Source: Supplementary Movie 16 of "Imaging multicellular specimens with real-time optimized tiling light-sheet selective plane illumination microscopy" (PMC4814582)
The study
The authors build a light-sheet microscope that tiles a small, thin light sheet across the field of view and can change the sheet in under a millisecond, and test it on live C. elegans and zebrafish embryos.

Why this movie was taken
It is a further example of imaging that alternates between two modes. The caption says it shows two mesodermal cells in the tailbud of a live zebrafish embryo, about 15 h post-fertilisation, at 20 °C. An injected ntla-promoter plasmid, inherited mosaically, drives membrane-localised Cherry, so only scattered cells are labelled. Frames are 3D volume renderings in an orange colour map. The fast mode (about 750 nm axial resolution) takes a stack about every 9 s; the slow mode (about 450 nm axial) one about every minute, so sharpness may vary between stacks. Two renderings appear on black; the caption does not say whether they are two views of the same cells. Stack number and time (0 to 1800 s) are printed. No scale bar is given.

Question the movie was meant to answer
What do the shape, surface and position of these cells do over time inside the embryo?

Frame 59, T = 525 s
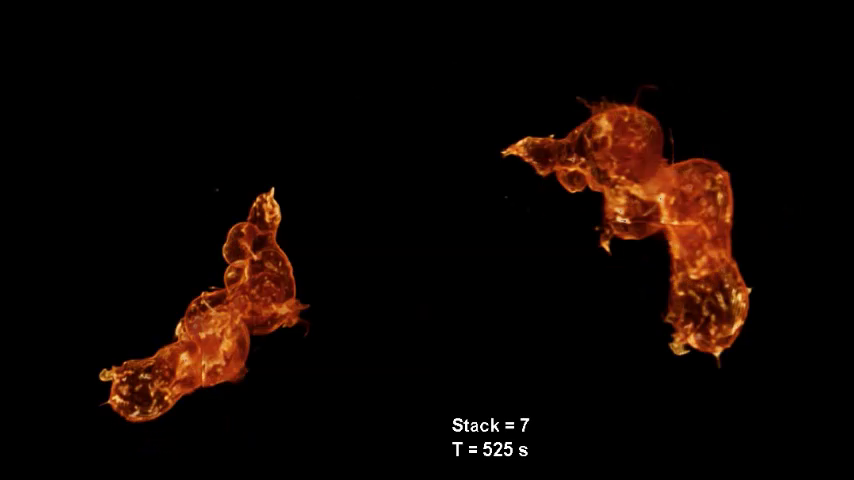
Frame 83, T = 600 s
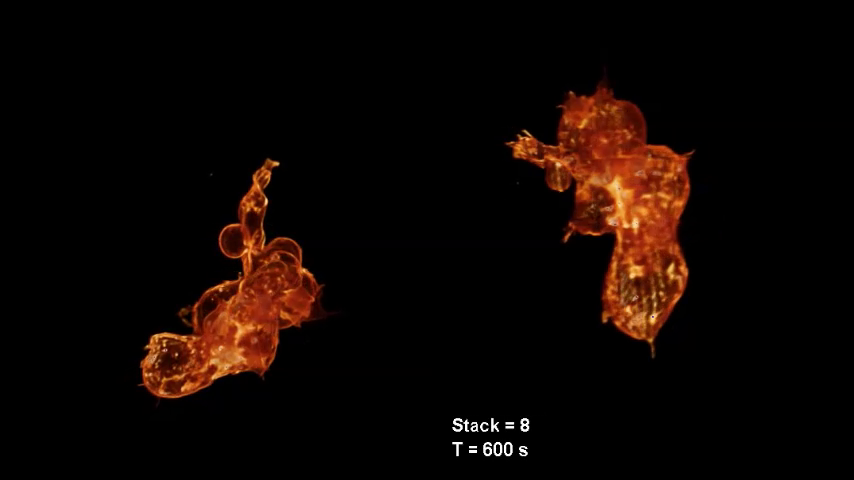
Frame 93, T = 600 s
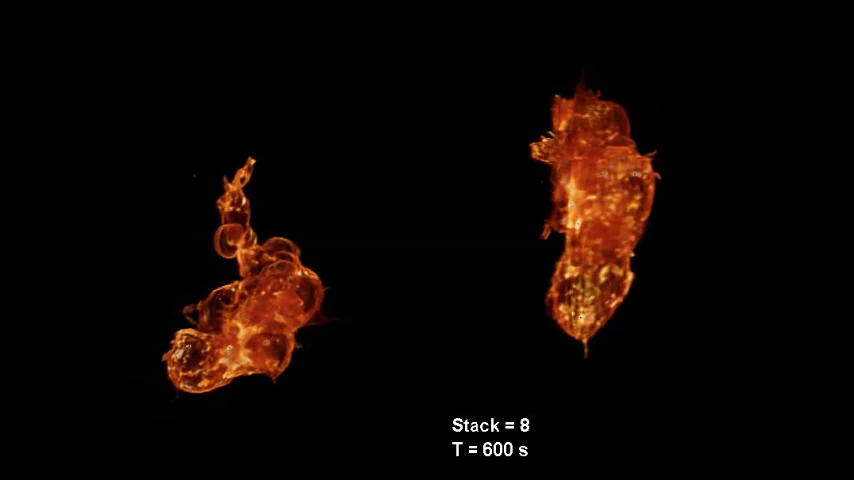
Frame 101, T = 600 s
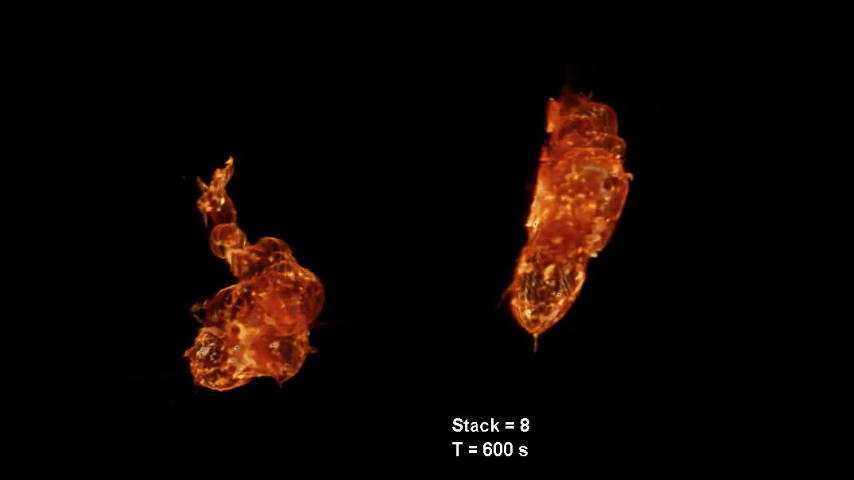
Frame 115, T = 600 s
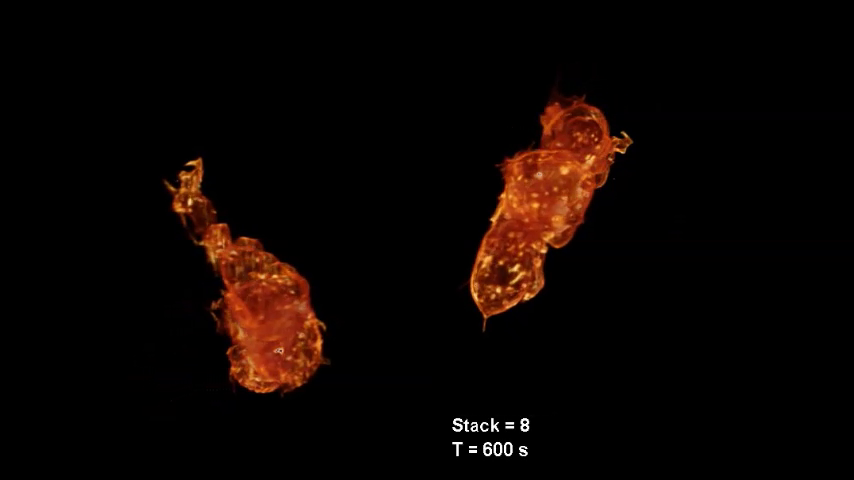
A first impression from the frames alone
Filopodium-like and smooth bleb-like protrusions occupy separate regions of one cell, with a nearly spherical bulge hanging by a neck from a thinning arm. The full turn at 600 s shows a thin-walled sphere with a narrow neck on the arm shaft and broader domes at its base. Fingers are restricted to the arm tip and the spiky patch. The bulges contain few of the bright puncta that fill the trunk. Blebs are known to start with little cortex and few organelles, and to form where contraction raises pressure. A narrow-necked sphere on a collapsing arm could also be pearling of a tubular process under membrane tension, or a pinched remnant. The arm itself may therefore be converting from an actin-supported protrusion to a pressure-driven one, all within a contact-rich tissue.

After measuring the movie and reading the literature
Blebs swell beside a thinning, filopodia-tipped cell arm
In one mesoderm cell of one live zebrafish tailbud, smooth bleb-like bulges gather around a thinning arm that keeps thin fingers at its tip, and the bulge on the arm's side shrinks once and swells once more before it merges back towards the cell.

This is one cell in one embryo, with only its membrane labelled. Actin, myosin, pressure and flow could not be tested, so bleb is a reading of shape and motion.

Two labelled mesodermal cells touch; the paper calls them another pair, distinct from Figure 5. I take the two renderings as views of the same pair, because both show an arm with one side sphere throughout the turn (inference).

From 300 to 600 s the upper cell's broad arm thins: width 25-85 px behind the tip falls from about 50-60 px to 18-38 px. Over that time smooth domes gather at its base and a sphere of radius about 16 px appears on its side. Fingers remain at the tip and on the far-side patch. The first reader saw this correctly but overstated two points. A third finger tuft sits on a smooth dome and thin processes later arise beside another, so regions are not strictly separate. Only the sphere at 600 s looks poor in puncta, on counts of 0-2; the domes are not, and the sphere later holds 1-6.

The most useful evidence follows 600 s, at 7.5 s per stack. The arm bulge loses roughly 73% of its fitted area in 45 s, rounds up and swells over about two minutes, joins the cell broadly near 800 s and is small by 922 s. That is one cycle of one bulge. Some circle fits are poor and the late swelling includes widening of the base, so the numbers are approximate. A smaller side bulge disappears between successive stacks. Debris or a sealed vesicle is unlikely; pearling is disfavoured because the shaft runs past a single lateral sphere, though radii were not tested.

The best reading is ordinary blebbing around a retracting protrusion, about 0.8. Its cause (normal migration or EMT, light stress, recent division) is open. Its persistence, about 200 s, is long for a bleb. Conversion of the arm is not shown, because its fingered tip persists. The 600 s slow stack may be distorted by movement.

The other pair shows no such bulges in the frames sampled by eye. The source passages and supplement search return no blebs. Mixed blebs, filopodia and lamellipodia are known in zebrafish mesendoderm, as are alternating bleb-rich and actin-rich phases and blebs flanking protrusions in Dictyostelium. What remains new is a tailbud example with one reswelling bulge on a thinning arm.

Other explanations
(a) Pearling of a tensed tube (about 0.07): FOR, thinning shaft, round shape. AGAINST, one sphere hangs to the side while the shaft runs past it in both renderings, and it later merges broadly. Radii were not tested against predictions.
(b) Slack membrane left by arm retraction (about 0.08, may coexist with blebbing): FOR, timing. AGAINST, reswelling after shrinkage.
(c) Separate body, debris or sealed vesicle (about 0.02): AGAINST, broad continuity at 802-825 s, though before about 795 s continuity is only inferred.
(d) Cause of the blebbing, not an alternative to it: light stress, recent division or normal EMT/migration. None can be distinguished. FOR light stress, repeated illumination; AGAINST, the other pair did not visibly bleb. Cell death is unlikely because the cell later spreads with spikes (brief's whole-movie sheets, by eye).
(e) Rendering or slow-stack distortion: not the sole cause, since the bulge is in many fast stacks; it may distort the 600 s geometry.

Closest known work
NEAREST OPENED: PMC2994655 (Diz-Munoz 2010): zebrafish mesendoderm progenitors in vivo make spherical blebs, lamellipodia and filopodia; it says Fundulus germ-layer progenitors often form different types simultaneously. Same: tissue class, coexistence in one cell. Differs: gastrula, actin marker. Left as new: this tailbud example and the position of one reswelling bulge on the side of a thinning arm.
PMC5010735 (opened): the same progenitors alternate actin-rich runs and bleb-rich tumbles; gastrula, transplanted cells.
PMC5532237 (opened): Dictyostelium blebs favour concave flanks beside pseudopods; model also applied to a Fundulus deep cell. Same location, no necked sphere in the passages read.
PMC6391022 (opened): blebs in zebrafish germ cells fill by cytoplasmic flow; other cell type.
PMC4632591 (abstract listed only): oscillating bleb expansion and retraction.
PMC13268175 (opened): tailbud progenitors undergo EMT; cites Goto 2017, whose text was unavailable. Leads from memory, untested: Row 2011 and Goto 2017 describe bleb-rich transitional zebrafish mesoderm; if so, little here is new.

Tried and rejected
Puncta scarcity as a general property of bulges: rejected for the domes, weak for the sphere. The lower-cell pole comparator in a check wandered (0.22-1.77 puncta per 100 px2, sometimes below the sphere) and is not relied on. Conversion of the arm: not supported. Repeated re-inflation, as I first wrote: narrowed to one cycle. Strict separation of fingers and bulges: rejected. Absolute bleb sizes: no scale bar. Repeated frames: held stacks differ by near zero, so distinct clock times were used.

